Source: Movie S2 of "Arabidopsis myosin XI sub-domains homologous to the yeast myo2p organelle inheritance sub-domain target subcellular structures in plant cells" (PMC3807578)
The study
Myosin XI motors carry cargo along actin in plant cells. The authors fuse YFP to a 42-amino-acid piece of the tail (the PAL sub-domain) of Arabidopsis myosin XIs, without the motor domain, and express the fusions transiently in Nicotiana benthamiana leaves by Agrobacterium infiltration. They ask where each fusion goes and what expressing it does inside the cell.

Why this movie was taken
It belongs to a set of four, each with a single fusion expressed alone. Here it is the PAL sub-domain of XI-C/E (identical in the two myosins). Living leaf epidermal cells, single panel, one channel: yellow is the YFP fusion; there is no organelle marker. Confocal time-lapse, 10 frames, printed clock from 0 to 29.390 s, so about 3.3 s apart. No scale bar.

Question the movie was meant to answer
Where is the YFP signal in these cells, and how does it behave over about half a minute?

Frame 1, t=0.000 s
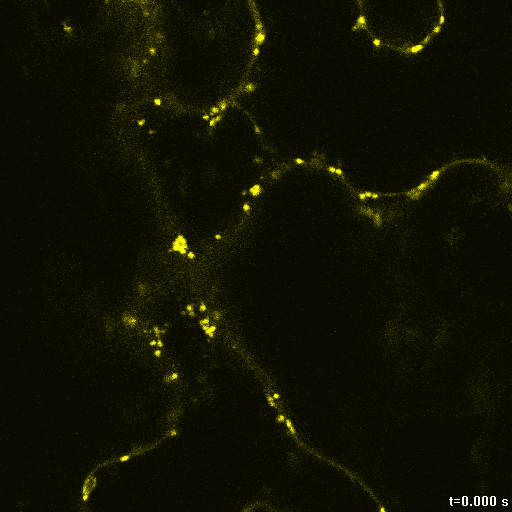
These are lobed leaf epidermal (pavement) cells, each mostly filled by a central vacuole that presses the cytoplasm into a thin layer against the wall. In plant cells generally, myosin XI motors walk along actin, hauling organelles and driving cytoplasmic streaming, while the tail helps select cargo. The YFP fusion here carries only the 42-residue PAL piece of XI-C/E, so it cannot walk itself; any directed travel would have to come from the cell's own motors or from streaming. The experiment asks what this fragment associates with, and whether those bodies still move.

At the start, the fusion is concentrated in many small bodies, with a weaker signal in the surrounding cytoplasm that probably represents unbound protein. The bodies sit singly or in short rows within the thin cytoplasm along the curved cell margins, and gather into clumps where the cytoplasm broadens between lobes. The vacuole-filled interiors are nearly empty. The clumps look like groups of separate bodies, some touching, rather than one large structure. They could be Golgi stacks, peroxisomes, other vesicles or aggregates of the fusion itself; without an organelle marker, their identity stays open. One frame cannot show whether they are travelling or held in place.

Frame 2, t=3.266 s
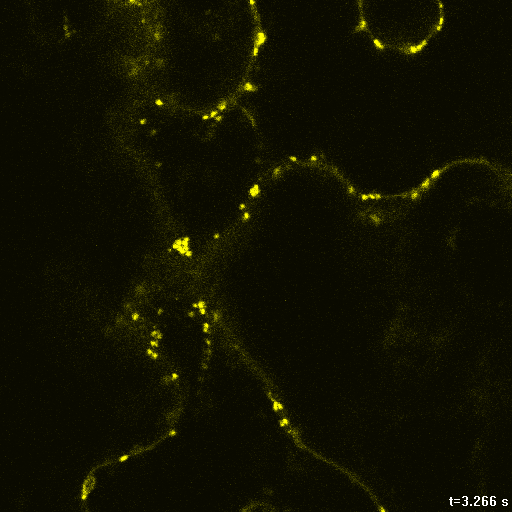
The bodies carrying the PAL fusion are mobile, but not uniformly. Below the broad cytoplasmic junction, the compact clump has given way within 3.3 s to a single file of bodies running away from the junction, dimmer toward its far end. Such an ordered line suggests bodies drawn out along a track, probably an actin bundle in a thin cytoplasmic strand, by the cell's own myosins or by streaming; the dimming may mean the strand leaves the focal plane. The sampling is too coarse to prove that each body in the file came from the clump.

Along the lobed margin, a close pair has left its place while a nearby cluster and several single bodies barely shifted. The large clump stays put, but its members repack and its satellite body now touches it, supporting a group of separate bodies rather than one solid mass. Expressing the fragment has therefore not frozen all movement, though without an unexpressing control we cannot say whether it slows it.

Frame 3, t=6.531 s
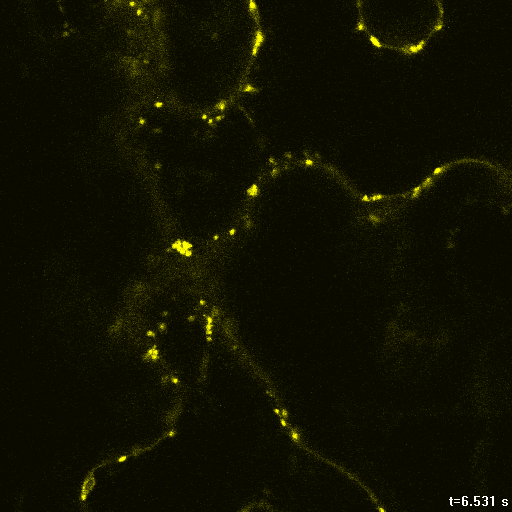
The bodies keep changing places while the routes they follow persist, as expected if they move along fixed tracks. Below the junction, the long file has become a short, tight row near its upper end, and the clump above it has shrunk to about one body. Probably some clump members entered the row while the farther bodies drew back or left the focal plane; 3.3 s sampling cannot separate these. A faint diffuse signal still marks the emptied path, which supports a cytoplasmic strand there but weakens my earlier picture of simple one-way travel away from the clump.

Elsewhere, a body appears on the lobed margin nearer the junction, where a close pair has faded, while on the lower margin a cluster loosens and a body appears farther from the junction. The large clump again only repacks, and the bright cluster on the lobed margin barely shifts. This patchiness fits intermittent, local transport better than bulk streaming, which should carry neighbours along together.

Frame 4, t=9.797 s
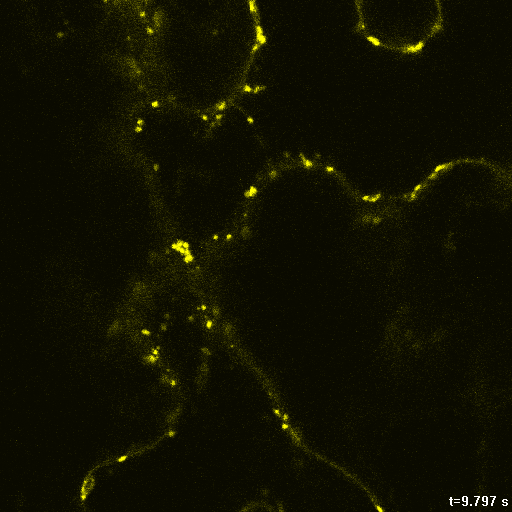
The bodies keep using the same thin cytoplasmic routes, now including a second strand. A body appears on the fine strand linking the two upper margins, which carried only diffuse signal 3.3 s ago. It may have come from the nearby cluster, which now shows fewer distinct members. This strengthens the idea of tracks, probably actin bundles, that bodies board intermittently.

Below the junction, the tight row is reduced to one bright body, with a faint blurred one farther down the path. The small group above it has barely grown, so the missing bodies probably moved on or left the focal plane rather than gathering back there, as I suggested earlier might be happening.

The large clump loosens into an elongated group with its lower members drawn toward the junction, yet none clearly departs. Meanwhile the pair beside it closes up slightly and the lower-left margin bodies hardly move. Mobile and nearly stationary bodies thus coexist within the same cytoplasm, but the fusion's signal cannot show whether they differ in identity or only in attachment to tracks.

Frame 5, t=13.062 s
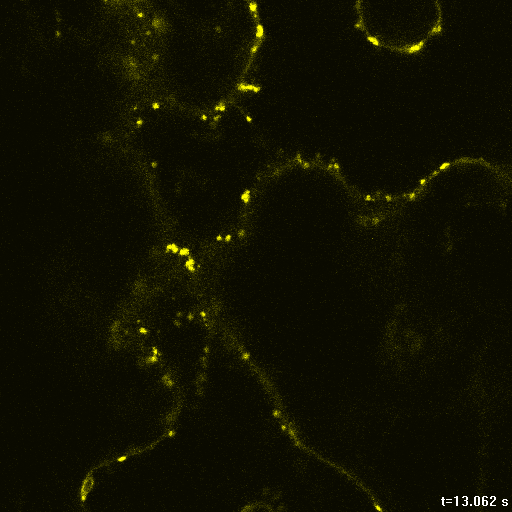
The large clump at the junction is coming apart. Its members now form a chain of three small groups: the upper one has shifted sideways by about one body width, away from the broad cytoplasm, while the lower end has been drawn about two widths toward it. This is the clearest evidence so far that the clump is a loose gathering of separate bodies rather than one solid aggregate of the fusion. Such diverging, unequal displacements are hard to explain by a single streaming current; separate pulls along differently oriented actin tracks are more likely, though loosened tethering could also contribute.

Elsewhere, a short file on the far lobed margin separates into distinct bodies, while the cluster near the upper margin tightens into a compact row. Below the junction, the bright body is gone and one appears on the right-hand lower margin, but the 3.3 s gap prevents matching them. The body on the fine upper strand has barely moved, so being on a presumed track does not ensure steady travel: it may be paused or tethered.

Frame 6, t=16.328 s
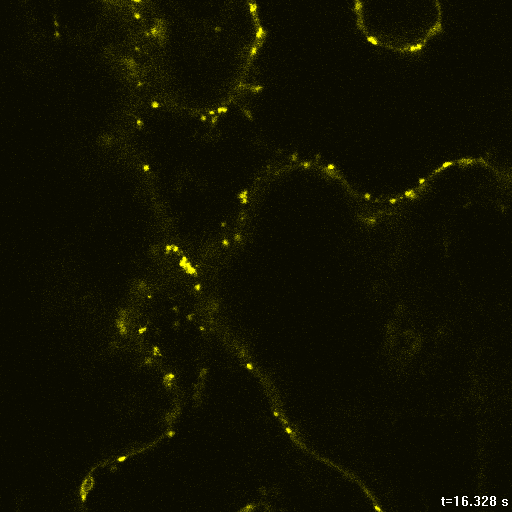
The bodies at the junction regroup rather than simply disperse, so "coming apart" overstated the last interval. The middle group of the chain has joined the lower one in a dense elongated file, leaving a pair behind at the upper end. A single body now lies beyond the file, toward the broad cytoplasm. It is the best candidate yet for a departure, though it could have risen into focus. Repeated joining and parting suggests weak, reversible tethering, with bodies probably tugged intermittently along actin.

The compact row near the upper margin has nearly vanished within 3.3 s, leaving one dim body, so gathering there did not mean lasting anchorage. The body on the fine strand is reduced to a faint smear, meaning it moved or left focus. On the neighbouring lobed margin, two equally bright bodies give way to a bright one and a dim one set farther apart; the pair has probably separated, though the dim one may be a different body. Meanwhile, on the right-hand lower margin, the body that appeared last time probably advances a short way from the junction, far less than the fastest changes elsewhere.

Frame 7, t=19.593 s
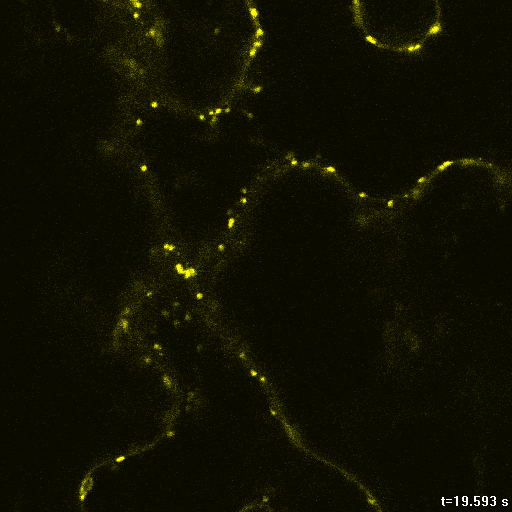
The bodies on the lobed margin next to the junction have been redistributed along the cytoplasm: the cluster there has thinned to two separate bodies, and a bright elongated one now lies below it, toward the junction. If it left the cluster, it covered about six body widths in 3.3 s. But a dim body lay only about two widths from that spot last time, and it could have stepped there while coming into focus, so a fast run is possible rather than shown. This cluster had barely shifted early on, so a long pause need not mean permanent anchorage.

At the junction, the dense file bends into a compact angled group while the pair above it stays. The single body beyond it persists and lies about two of its own widths farther away, strengthening the case for a departure. On the right-hand lower margin, three bodies now form a loose file above a nearly stationary neighbour, while the lowest body has dropped out of view. Fast, slow and paused bodies along the same margins argue against bulk streaming that moves the whole layer together. They do not exclude narrow local streams: inert particles in N. benthamiana cells show much the same mix of slow motion and near-immobility as organelles (PMC4591342).

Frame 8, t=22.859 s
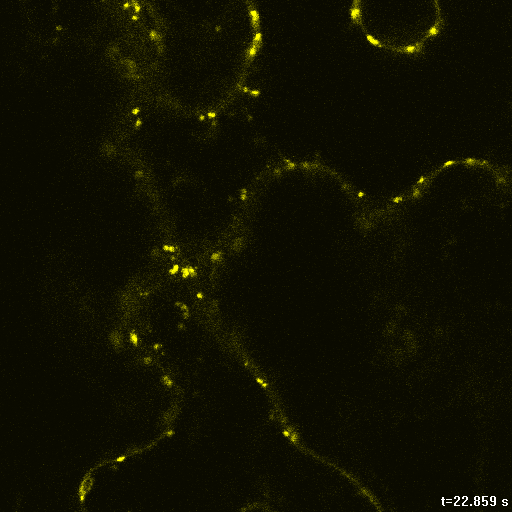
The dense group at the junction splits again, into two small groups side by side, while the pair above it stays put. This fits the reversible gathering seen earlier. The single body beyond them has not moved on, so the departure I favoured has at least paused; it may be tethered there.

Transport is clearer on the right-hand lower margin. The upper three bodies shift one to two body widths away from the junction, with the leading two now a tight pair. Their formerly stationary neighbour fades to a trace, while two bodies appear farther along. One of these could be that neighbour after a faster run, but it sits where the lowest body dropped out of view last time, so that body returning to focus is the simpler reading. The shared direction and unequal steps of the upper three fit motors pulling along similarly oriented actin, though a local stream could also carry them.

On the lobed margin, the bright elongated body disappears without a clear successor, and the body nearest the junction looks broader and blurred, so some bodies probably shift in depth as well as along the margin.

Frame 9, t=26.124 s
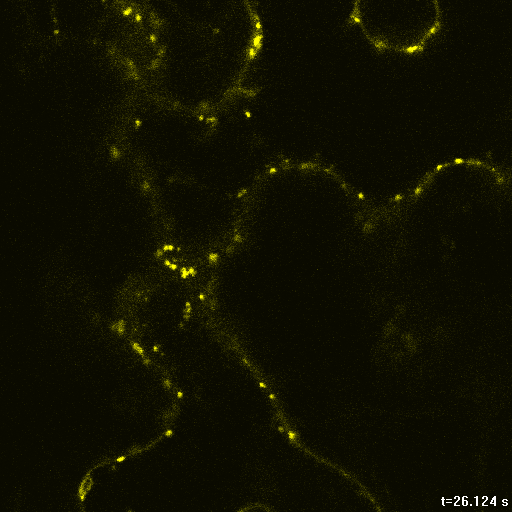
The junction bodies keep trading partners without leaving. The left-hand group slides off its neighbour toward the persistent pair above and draws out into a short row; with a dimmer body between them, they now outline an open hook. The right-hand group holds its place, so the pull is again local, probably along a curved actin strand or around some unlabelled organelle. The single body beyond shifts by less than its own width after its pause, so it is held back or slowed for now rather than steadily leaving.

On the right-hand lower margin, the tight pair separates: the leader probably runs on about three body widths from the junction while its partner advances about one. Such unequal travel by touching neighbours argues against one current carrying both evenly. It fits separate motor attachment, or one body lying in a narrow local stream and the other at its edge.

On the left-hand margin, a bright body appears farther from the junction, while the bright body upstream dims and stretches along the cytoplasm. Near the upper margin, the pair fades, and the body on the fine strand brightens again close to where it was first seen. Since a dim body stayed there in the intervening frames, it has probably moved in and out of focus while held on the strand, rather than run along it.

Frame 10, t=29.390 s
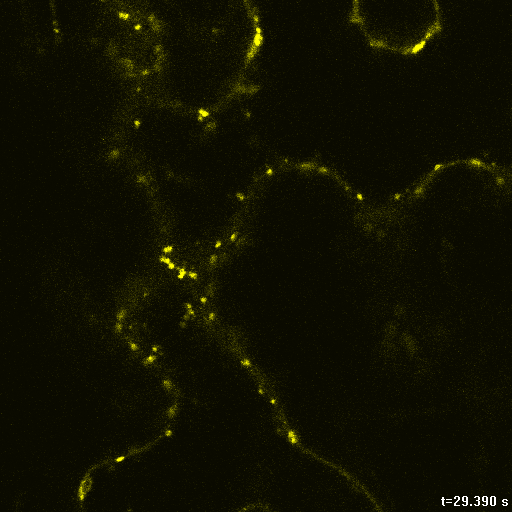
The junction bodies stay gathered to the end while continuing to rearrange. The short row closes toward the upper pair and the right-hand group opens into two, turning the hook into a nearly continuous chain, as bodies sharing one curved actin strand might do. The single body beyond steps on by about its own width. Since it first appeared it has travelled a little over three widths, mostly in one early jump, then paused and moved slowly. It is therefore not firmly tethered; stop-and-go travel fits better.

Along the right-hand lower margin, two neighbours take small steps away from the junction, while the body behind them, dim last time, brightens in place. On the left-hand margin, the elongated signal shrinks to one body, and another brightens farther along where a blurred one has persisted, so a return to focus is as likely as a short run. The bright body beyond has gone. At the upper margin a compact bright group forms while the body on the fine strand dims in place; nothing shows travel between them.

Over half a minute, then, the PAL fusion marks small bodies that move intermittently along the thin cytoplasm, probably by actin and myosin, whether pulled directly or carried in local streams. Their identity, and whether the fragment alters their speed, would need organelle markers and a control.

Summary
The PAL fusion lacks a motor, so the travel of the bodies it marks must come from the cell's own machinery, probably myosins on actin, within the thin cytoplasm around the vacuole. At 0 s the bodies sit along the lobed margins and in clumps near the broad junction. By 3.3 s bodies form a file below the junction, which shortens by 6.5 s and is down to one bright body at 9.8 s; this has gone by 13.1 s, while weak signal on the path fades to background by about 23 s. The large junction clump stays compact to 6.5 s, loosens at 9.8 s, opens into a chain at 13.1 s, regroups at 16.3 s, splits at 22.9 s and ends as a chain at 29.4 s. One body beyond it, if the same throughout, moves a little over three of its own widths from 16.3 to 29.4 s, allowing for a slight drift of the sample. More than half of this is one jump before 19.6 s, followed by a pause and slow steps, so it moves stop-and-go. Paused and moving neighbours coexist, which argues against bulk streaming of the whole layer. It does not separate direct pulling by motors from narrow local streams, which are thought to carry even inert particles at organelle-like speeds in this species (PMC4591342).

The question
The YFP signal is concentrated in many small bodies within the cortical cytoplasm and its strands, over a weaker diffuse signal in the cytoplasm; the vacuole-filled interiors stay almost empty. This pattern is clear at 0 s and persists to 29.4 s. The bodies move unevenly: some pause throughout, others step along the margins, and clumps join and part, as the junction shows at 9.8, 16.3, 22.9 and 29.4 s. Several apparent arrivals are bodies brightening again in place, probably through focus. The movie therefore answers the question partly. Distribution and mobility are clear. Body identity, the molecular cause of movement and any effect of the fragment are not, because marker and control are missing and 3.3 s gaps make most fast tracks ambiguous.

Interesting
1. The junction clump loosens into separate bodies and regroups (9.8 to 29.4 s). This could mean weak contacts between organelles, or crowding where actin tracks meet. I am confident of the rearrangement, not the cause. Imaging an actin marker with organelle markers at faster, volumetric sampling, with and without latrunculin, would separate these.

2. Several bodies along the lower-left margin hold their places throughout, apart from the shared drift, while bodies nearer the junction rearrange. Local anchorage, perhaps at ER–plasma membrane contacts, or a lack of active tracks or streams could explain this. The contrast is fairly clear; the mechanism is a guess. Longer tracking with ER and actin markers would test it.

3. Farther down that margin, fusion-bearing cytoplasm outlines a persistent, lens-shaped pocket with a bright body at its tip. The pocket is dimmer than its rim but not empty: its signal is about five times the vacuole background, from cytoplasm above or below, blur from the rim, or fusion inside. A plastid or another organelle may displace the cytoplasm, or a strand may leave and rejoin the margin. The outline is clear, its identity uncertain. Chlorophyll autofluorescence, a stromal marker and a z-stack would help.

